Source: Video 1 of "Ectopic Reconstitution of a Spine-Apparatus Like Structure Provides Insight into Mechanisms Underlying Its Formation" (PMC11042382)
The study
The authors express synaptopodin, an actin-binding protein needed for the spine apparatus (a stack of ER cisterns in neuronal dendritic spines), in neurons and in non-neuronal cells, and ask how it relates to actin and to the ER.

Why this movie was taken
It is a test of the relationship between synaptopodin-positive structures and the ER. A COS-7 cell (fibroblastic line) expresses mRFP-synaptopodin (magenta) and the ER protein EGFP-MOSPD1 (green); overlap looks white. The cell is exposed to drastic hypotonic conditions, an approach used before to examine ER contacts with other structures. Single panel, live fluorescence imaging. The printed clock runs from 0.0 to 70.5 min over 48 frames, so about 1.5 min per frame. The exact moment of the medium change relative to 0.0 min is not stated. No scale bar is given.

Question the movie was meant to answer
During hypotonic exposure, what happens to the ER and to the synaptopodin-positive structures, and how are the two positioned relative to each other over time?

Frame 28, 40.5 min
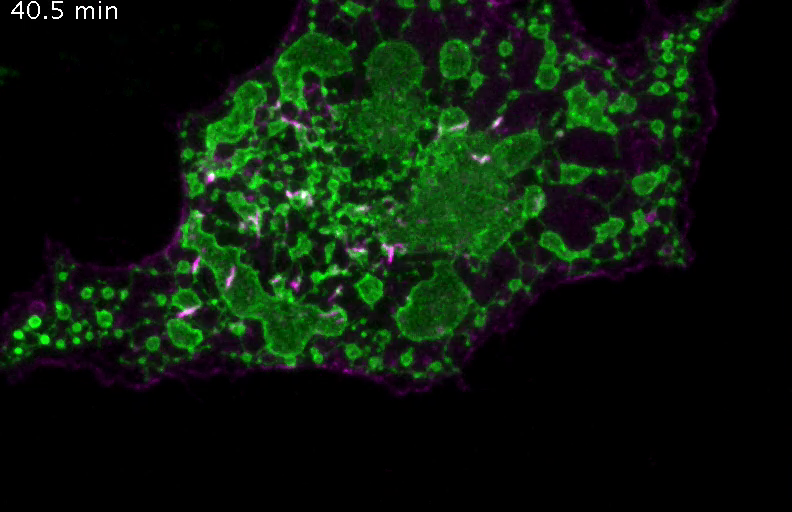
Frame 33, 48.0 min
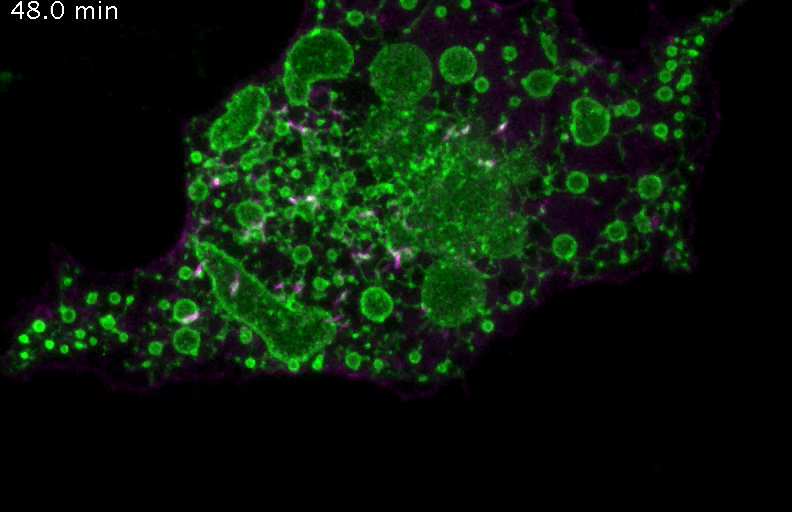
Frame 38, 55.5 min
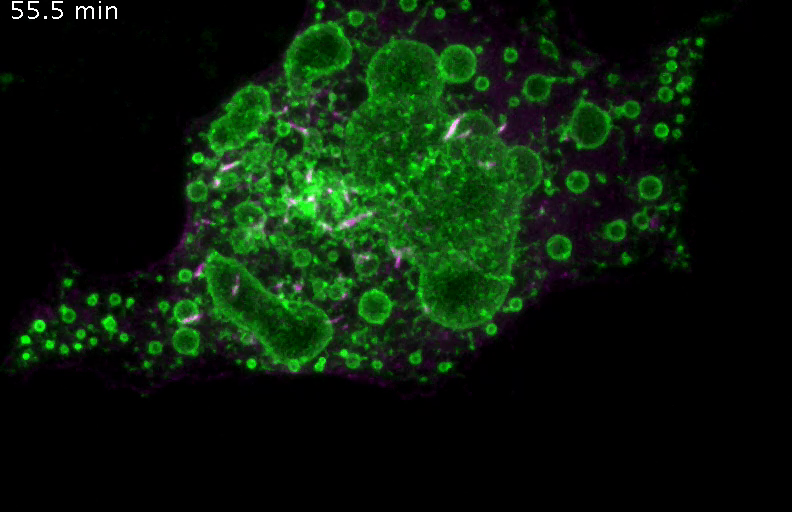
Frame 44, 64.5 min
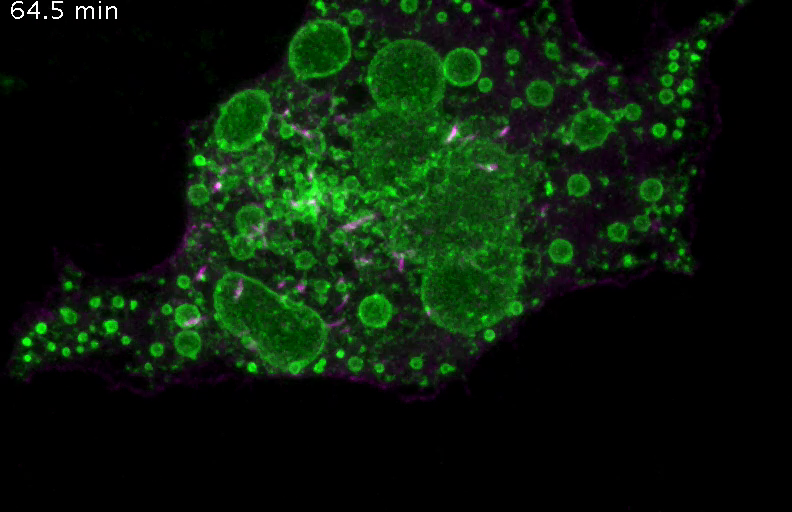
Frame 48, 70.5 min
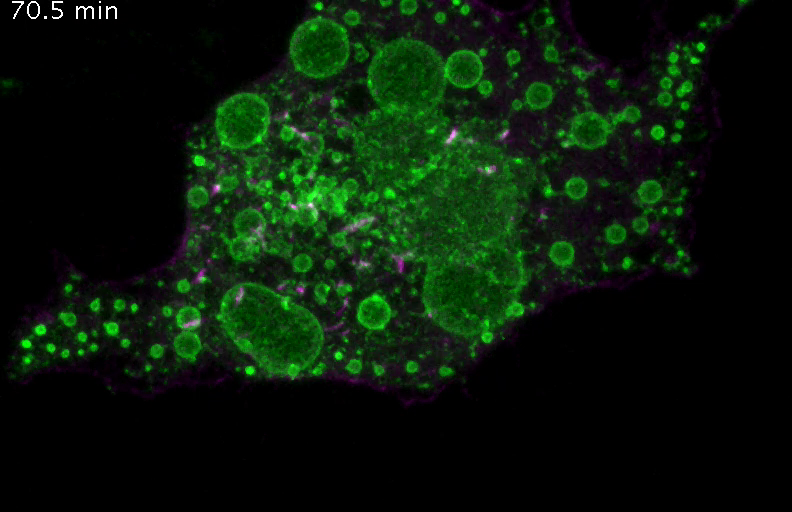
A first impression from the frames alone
Two rod groups on one cisterna behave differently as its ends retract. Seen: at the left end the rod stays within the MOSPD1 outline while the tip withdraws towards it, and the rim never passes it; the rod shifts slightly once the tip arrives. At the right end, faint rods that lay on or at the lobe at 40.5-43.5 min stay in place while the membrane withdraws, and by 64.5-70.5 min they lie just outside it. Inference: attachment may differ between rods, with one able to pin or take load from the membrane and others releasing it. The left tip could still simply not have retracted far enough, and the right rods may keep a thin, unresolved ER strand.

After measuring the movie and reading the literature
Swelling ER sac rounds up, uncovering rods
As one swollen ER sac rounds up over 30 minutes, four of the five synaptopodin structures on or touching it end up outside it, while the fifth is reached by the sac's edge only as the movie ends, so whether any of them holds the membrane back is untested.

The decisive tests of this finding, depth imaging, cutting or depolymerising the rod, and a longer recording, do not exist here. What can be checked is position over time, on one cisterna in one cell.

A long, swollen ER cisterna rounds up late in the hypotonic movie. The first reader saw the left rod stay inside and the faint right rods end outside, and proposed that the left rod might pin the membrane while the others let go.

With stage drift removed, the positions largely hold. Of five synaptopodin structures on or touching this cisterna, four are outside by frame 48 and one, the left rod, is inside. But two of those four lie at the left end: a rod touching the flank until frame 38 and clear by 42, and a punctum passed at frames 38-39. The outcome therefore does not sort by end. On the right, the short rod is out by about frame 32, whereas the longer one keeps its inner end under the rim and is clear only in the last frame. That could be end-on holding, but a rim sliding over a nearly stationary rod looks the same.

The left rod does not wait for the tip. It moves about 4 px while the tip is some 40 px away and 6 px in all, as much as a spot outside the cisterna. The tip comes within 5-7 px of it only at frames 47-48. The cisterna shortens at 4-5 px per frame throughout, without a stall, and another cisterna with no obvious rod inside rounds similarly, by eye.

Some measurements point the other way. The left tip slows from 4.4 to 2.6 px per frame as it nears the rod, while the right rim speeds up, as mild load-bearing could produce. The left rod keeps a bright ER patch. Rods are not strictly fixed, and the retained rod started only slightly deeper than one that was lost (16 against 11 px).

I favour passive uncovering of rods by a rounding membrane, at about 65%. Pinning (12%) and differing attachment (18%) are not excluded. 'Outside' also does not mean free of ER: the side rod keeps an ER blob.

The source paper already reports that 90% of synaptopodin elements still touch ER at 60 min and plots those with no contact; the published legend agrees, and the supplement text adds nothing on this experiment. Only the order of separation on one cisterna is left as new. The other movie is an EM stack, so repetition is untestable.

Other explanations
1. Rod L takes load or pins the membrane and the others release it (first reader): about 12%. For: local slowing of the left tip with compensating speed-up at the right; L's ER patch; L's inward drift. Against: the drift precedes tip approach and equals that of an outside spot (m2); total shortening does not slow; contact is near only at f47-48; n=1 rod.

2. Attachment differs between rods, or along RA, without load bearing: about 18%. For: different separation times (RB about f32; punctum f38-39; side f39-42; RA f48). Against: times also follow when the rim reaches each one; simple overlap explains RA; one focal plane.

3. Artefact of drift, bleaching or focus makes the separation: under 5%. Against: registered kymographs are smooth and neighbouring rods stay put. f36, f39 and f42 are dimmer or refocused but the trend continues through them.

Not exclusive of the above:
4. Some rods were never attached and overlapped only in projection. For: no z data; L could lie over or under the sac. Against: RA and RB lie on MOSPD1-positive membrane for more than 20 frames before f28; the source EM shows such bundles between ER sheets.

5. A thin ER strand remains on freed rods. Green on RA/RB at f46-48 is 45 against 37/32 in the ring; 'side' keeps an ER blob (78 against 46). So 'outside this cisterna' is not 'free of ER'.

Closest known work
Nearest, opened in passages: PMC11042382 and its published form PMC11753949. Same movie; persistence in most rods and a minority without contact are reported. Left as new: only the order and timing in which 4 of 5 structures come to lie outside one cisterna.
PMC11069511 (passages opened): giant ER vesicles from hypotonically treated Cos7 cells, with contacts and mechanics. Same swelling approach; no synaptopodin rods in the passages read.
PMC7132286 (King 2020) and PMC8077184 (Guillén-Samander 2021), cited for the method: tried, not in the open collection, not read.
PMC6755523 (abstract only): hypotonic stress alters fibroblast cytoskeleton, vimentin first.

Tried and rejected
Threshold outline of the cisterna leaked into neighbouring ER and was discarded for edge tracking and watershed. Tip values at f31-33 ran backwards and are not used. A spring-free release from rod 'side' (tip 3.4 px/frame at f34-38, then 4.6) was within edge noise. 'Rods stay fixed' was narrowed after m1, m2 and L were found to move 4-6 px. End-on holding of RA was demoted because passive uncovering explains it. A quantitative rod-free control was not run; the rod-free cisterna was judged by eye. Literature searches returned no report of rod-by-rod release.

